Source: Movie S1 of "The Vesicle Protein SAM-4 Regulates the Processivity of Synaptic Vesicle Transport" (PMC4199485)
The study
The authors use the touch receptor neurons of living C. elegans, mainly the PLM neurons with their long anterior neurite, to study how synaptic vesicles are carried along axons by the kinesin UNC-104/KIF1A, and to ask what the protein SAM-4 does in this process.

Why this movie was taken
It is part of the work on where SAM-4 is found inside the neuron. Green is GFP-RAB-3, a synaptic vesicle marker; red is SAM-4-TagRFP; both are expressed in touch receptor neurons. Single view, two colours merged, spinning-disc confocal. At each time point green was exposed first for 0.33 s, then red for 0.33 s, so a moving object can appear slightly shifted between colours. Images are 1 s apart; 60 frames, about 1 min. A related supplementary figure shows a PLM neurite about 30 µm from the soma with anterograde to the left; that this movie has the same position and orientation is likely but not stated. No scale bar is given for the movie.

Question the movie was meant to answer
How are the green and red signals distributed along the neurite, and how does each behave over time relative to the other?

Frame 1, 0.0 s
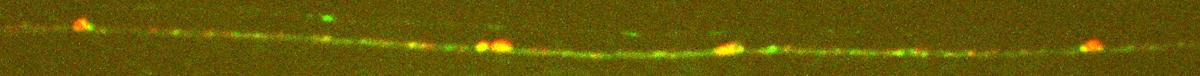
A single *C. elegans* touch receptor neurite is caught here in the middle of supplying its synapses. In these neurons, synaptic vesicle precursors made in the soma ride UNC-104/KIF1A outward along microtubules whose plus ends mostly point away from the cell body, while dynein brings cargo back. GFP-RAB-3 marks the vesicle membranes; SAM-4-TagRFP shows where SAM-4 sits. Other work places SAM-4, a myrlysin relative, in the BORC complex, which acts with the small GTPase ARL-8 on lysosomes and vesicle precursors. The movie can test whether SAM-4 travels on RAB-3 carriers or stays on other structures.

At the start, SAM-4 is concentrated in a few large, widely spaced accumulations. Some are strongly SAM-4-dominated, while others, notably one mid-neurite, also carry substantial RAB-3. These could be lysosome-related organelles or clusters of stalled carriers. Between them, the axon holds many smaller, dimmer puncta with varying proportions of the two proteins. The enlarged stretch has RAB-3-rich patches with little SAM-4 above a faint mixed signal, so the markers overlap only partly. One frame cannot separate moving from parked cargo, and in so thin an axon, overlap need not mean a shared membrane.

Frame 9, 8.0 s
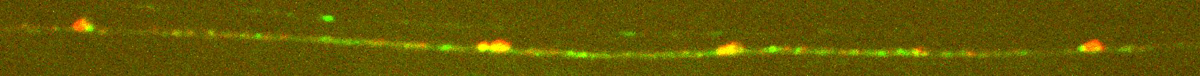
Small RAB-3 carriers are moving along the axon within seconds, while the large SAM-4-rich accumulations stay put. In the stretch between the two mid-neurite accumulations, one RAB-3 patch shifts steadily leftward from 0 to 3 s, leaving more even signal by 4 s. This would be anterograde if the probable orientation holds, fitting UNC-104-driven transport. SAM-4 signal keeps slightly ahead of it; since SAM-4 was exposed after RAB-3, that offset is what one carrier bearing both proteins would produce, although two neighbouring carriers could look alike. Farther right, another RAB-3 spot also creeps left between 2 and 7 s at about a third of that speed, so carriers on the same track differ in pace.

Not all RAB-3 is travelling: one patch beside the central accumulation and another just left of the paired accumulation flicker in brightness but hold their places from 0 to 8 s. The accumulations keep their own SAM-4/RAB-3 balance, so they probably hold parked membrane or organelles rather than carriers in transit. The RAB-3 spots lying off this neurite stay nearly fixed and should not be counted as its cargo.

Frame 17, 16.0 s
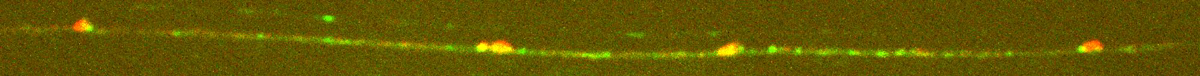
Carriers now move both ways, and SAM-4 rides some of them. Between the two mid-neurite accumulations, a RAB-3 spot appears at 12 s and runs rightward at a steady pace. It overlaps a parked RAB-3 patch at about 15 s and lies beyond it by 16 s, so it passed the parked membrane rather than stopping there. With the probable orientation this is retrograde, which fits dynein. A SAM-4 spot keeps pace just ahead of it from 12 to 15 s. SAM-4 was imaged second, so it led when a carrier went left and leads again now that one goes right; this makes a shared carrier much likelier than a chance neighbour.

SAM-4 also moves without a bright RAB-3 partner. A small SAM-4-rich punctum between the central and far-right accumulations shifts slightly left by 11 s, then abruptly dims at 15 s as SAM-4 signal appears to its right, farther on by 16 s. Part of this SAM-4 probably left on its own carrier. A RAB-3 spot coming from the far-right side reaches the stretch ahead of it by 13 s and stays.

Left of the paired accumulation, RAB-3 appears next to the accumulation at 9 s while the parked patch remains, so only part of that pool could have moved. The large accumulations do not move.

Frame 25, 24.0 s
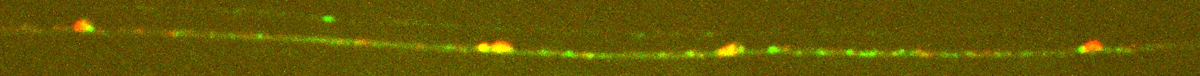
RAB-3 carriers keep leaving and passing fixed stops, mostly leftward, which is anterograde if the likely orientation holds. Left of the central accumulation, two carriers are at work. One spot, bright at 19 s, goes steadily left away from the accumulation through 24 s with little SAM-4. Another appears close beside the accumulation at 20 s, shifts left by 22 s and then halts. The accumulation probably released this second one, because the first is still visible on its own course. SAM-4 signal strengthens at the halting place as RAB-3 arrives, consistent with SAM-4 coming along, although weak SAM-4 lay nearby before.

The rightward carrier that overtook the parked patch is visible well beyond it at 17 s, while the patch stays. From 21 s another RAB-3 spot moves left from that patch and slows by 24 s. Some membrane is therefore held while other carriers come and go.

Between the central and far-right accumulations, SAM-4 settles beside a stationary RAB-3 spot at 17 s. The two stay together until 23 s and begin moving left together at 24 s, as expected if both are now on one carrier. Nearer the central accumulation, a small SAM-4-rich punctum holds still, so SAM-4 has both fixed and mobile pools.

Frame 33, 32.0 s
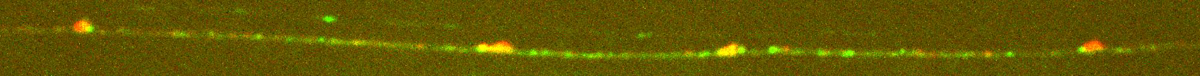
One carrier brings SAM-4 and RAB-3 leftward together and then the two separate. Between the central and far-right accumulations, both signals step left side by side from 24 to 26 s and stop where faint SAM-4 already lay. The SAM-4 there roughly doubles at 26 s and then stays, while the RAB-3 brightness has gone from it by 28–29 s and a spot farther left brightens. SAM-4 probably stayed behind as the vesicles moved on, or two coupled organelles came apart.

RAB-3 also gathers at a stopping place farther left. A compact spot holds still there while a slower one creeps left, touches it by 29 s and cannot be separated by 30 s, when the parked spot is brighter. The approach runs at about a third of the speed of fast carriers, suggesting frequent pauses or opposing motors. Crowding within the resolution limit explains the merger as well as fusion would. Little SAM-4 accompanies it.

Left of the central accumulation, one RAB-3 spot completes a long leftward run by 31 s without detectable SAM-4. The other, which had halted after moving left, turns back toward the accumulation at 28–29 s while SAM-4 stays at its halting place. That is a genuine reversal, as when kinesin and dynein act on the same cargo. The large accumulations stay fixed.

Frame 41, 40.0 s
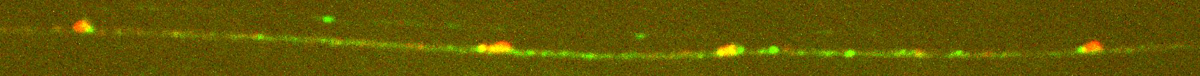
RAB-3 carriers are making leftward runs broken by stops at small SAM-4 puncta. In the stretch before the far-right accumulation, a compact RAB-3 spot moves left in steps from 32 s and reaches the SAM-4-rich punctum that settled there by 34 s. RAB-3 stays raised at the punctum until 37 s and is back to a low level by 39 s, while the SAM-4 does not move. RAB-3 then brightens just beyond, is compact at 39 s, and shifts left again by 40 s. This is probably one cargo pausing beside a fixed structure and restarting, which fits UNC-104 re-engaging if left is anterograde. No SAM-4 above background travels with it, though a few dim copies would be missed.

The merged RAB-3 spot right of the central accumulation also gives up a carrier. A spot emerges on its left side at 33 s and drifts slowly away through 40 s, while the remaining spot stays bright. The earlier merger was therefore at least partly reversible, or the arriving carrier simply passed through; fusion into one lasting compartment is less likely.

RAB-3 left of the central accumulation abuts it at 33 s and is hard to separate by 35 s, so the carrier that turned back probably joined it. The large SAM-4 accumulations stay parked.

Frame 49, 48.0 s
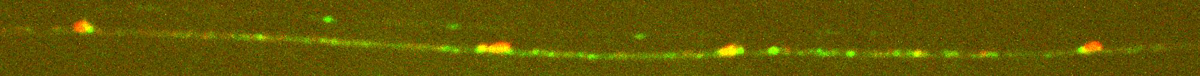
A carrier is leaving the paired accumulation leftward with SAM-4 on board. The RAB-3 patch that had been parked on its left since the start is lost from its place at 42 s, and a bright spot sits closer to the accumulation at 43–45 s. A spot then moves away leftward from 46 to 48 s, and a faint SAM-4 spot travels with it, slightly ahead, as expected for one carrier when SAM-4 is imaged second. This fits anterograde UNC-104 transport if left is away from the soma.

Elsewhere RAB-3 collects at stops with little SAM-4. In the gap left of the merged RAB-3 spot, the carrier that came out of that spot has nearly stopped by 40–44 s. A second patch is resolved on its right at 45 s, and by 47 s the signal has become a chain extending left. Carriers are probably arriving and stalling faster than they leave, although one cluster loosening would look similar.

Between the two small SAM-4 puncta, RAB-3 regroups into a compact spot at 45 s, so the step at 40 s was short. The left punctum carries more RAB-3 from 46 s, brightest at 47–48 s, with almost no displacement, probably because a carrier stopped there. The large SAM-4 accumulations have not moved.

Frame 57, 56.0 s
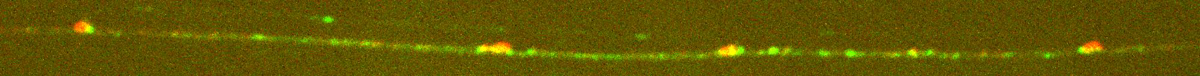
SAM-4 and RAB-3 finish a shared leftward run, while another RAB-3 run carries none that can be detected. The spot that left the paired accumulation continues left at 49–51 s with SAM-4 on it, slows at 51–52 s, and its RAB-3 stops at 53 s beside another small, fixed SAM-4 punctum. Its pace and direction fit UNC-104-driven transport with anterograde leftward. In contrast, a similarly bright RAB-3 spot leaves the chain right of the central accumulation at 49 s, moves away from the merged spot, and reaches a fixed SAM-4 punctum by 53–54 s without SAM-4 of its own. It stays there through 56 s. Carriers therefore differ in SAM-4 content, and spill-over of RAB-3 light cannot explain the SAM-4 seen on the first.

At the left small SAM-4 punctum, RAB-3 comes in from both sides: a spot moves rightward to it at 51–53 s, and by 55–56 s a compact spot has closed in from the right, probably from the pair farther along. The punctum and its RAB-3 creep left together slightly from 48 to 56 s, so they are probably attached to one another. The right small punctum fades after 50 s, through bleaching, SAM-4 loss or defocus. The large accumulations remain fixed.

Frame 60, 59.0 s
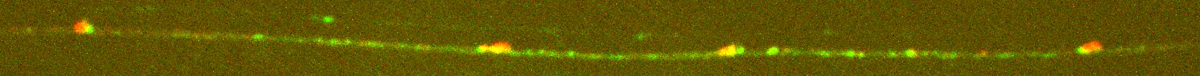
A cluster of RAB-3 carriers is loosening just right of the paired accumulation. The compact patch lengthens rightward at 57 s, separates by 58 s into a brighter spot on the right and a weaker one on the left, and is still two spots at 59 s. The carriers spread only a short way and in both directions, so opposing motors or a loosening tether are as likely as the start of dynein-driven, retrograde departure. Spots farther right were partly there already and need not have come from it. SAM-4 is faint at the cluster, too weak to say whether it moves with either part.

At the left small SAM-4 punctum, the RAB-3 spot on the right closes in by 57 s. RAB-3 is concentrated on the punctum by 59 s, with a weaker remainder to the right, so a carrier probably stopped beside it. SAM-4 at the right small punctum recovers only partly; fading by bleaching, with brief defocus, explains this without loss of the structure.

The large SAM-4 accumulations never moved. Across this minute the brightest SAM-4 sits on stationary structures, but a smaller pool travels: several RAB-3 carriers, moving in both directions, were accompanied by SAM-4, while others of similar brightness showed none.

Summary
This touch receptor axon carries synaptic vesicle precursors between its soma and distant synapses. UNC-104/KIF1A is known to drive outward runs and dynein the return. Throughout the minute, SAM-4 was most concentrated in a few large accumulations that never moved, each with its own share of RAB-3. Between them, RAB-3 carriers made short runs broken by pauses. Leftward movement, probably anterograde, predominated: at 0–3 s, in a long run at 20–31 s, at 23–27 s, during a slow approach and merger right of the central accumulation (ending about 29 s), at 31–34 s, and in two runs at 46–53 s. One carrier ran rightward at 12–17 s, passing a parked patch, and another turned back into the central accumulation at 28–35 s. A smaller pool of SAM-4 moved too, with some of these carriers and once without a bright RAB-3 partner (15–17 s). Carriers gathered at stopping places and left them again: a spot emerged from the merged one at 33 s, a chain built up at 45–48 s and then released a carrier, and a cluster beside the paired accumulation split at 57–59 s. The axon therefore behaved as a two-way route with many stops.

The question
SAM-4 and RAB-3 overlap in the large accumulations in variable proportions and in some small puncta, while many RAB-3 spots show little SAM-4. Most bright SAM-4 is stationary, whereas RAB-3 includes clear mobile and parked pools. SAM-4 nevertheless travels with some RAB-3 carriers. Co-movement is clear at 12–15 s (rightward), 23–27 s and 46–51 s (leftward), and weaker at 0–3 s. Where an offset is seen, SAM-4 leads in the direction of travel whether the carrier goes left or right, as expected for one object imaged second in SAM-4. Other runs of similar RAB-3 brightness (at 20–31, 31–34 and 48–53 s) show no SAM-4 above background, which argues against spill-over of RAB-3 light but does not exclude a few copies. SAM-4 is thus on a subset of moving carriers, and the movie alone cannot say whether it helps them move.

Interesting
First, RAB-3 repeatedly stopped near small SAM-4 puncta (34–37 and 53–59 s), and SAM-4 that arrived with RAB-3 at 26 s stayed when the RAB-3 moved on. These puncta might be places where carriers pause and exchange SAM-4. In worm motor neurons most vesicle-precursor pauses occur at microtubule ends [PMC7873188], so they could mark such ends; chance encounters are also possible, and confidence is low. Comparison with randomized positions, microtubule-end markers and *sam-4* mutants would test this.

Second, RAB-3 lies toward one side of some large SAM-4 accumulations: the right side of the leftmost and the left side of the far-right one, throughout. Opposite offsets cannot come from one uniform channel misalignment, so adjoining compartments are fairly secure; their identity is not. In PLM, RAB-3 is almost absent from moving carriers of the lysosomal protein CTNS-1 [PMC11081264], so stalled vesicles beside a separate SAM-4-bearing organelle are plausible. Lysosomal markers and correlative electron microscopy could resolve it.

Third, RAB-3 parking spots right of the central accumulation lasted through 59 s although carriers joined and left one of them. They could be vesicle reservoirs or traffic jams; their persistence is clear, their function speculative. Photobleaching would show how fast their vesicles exchange, and longer imaging whether they disperse.

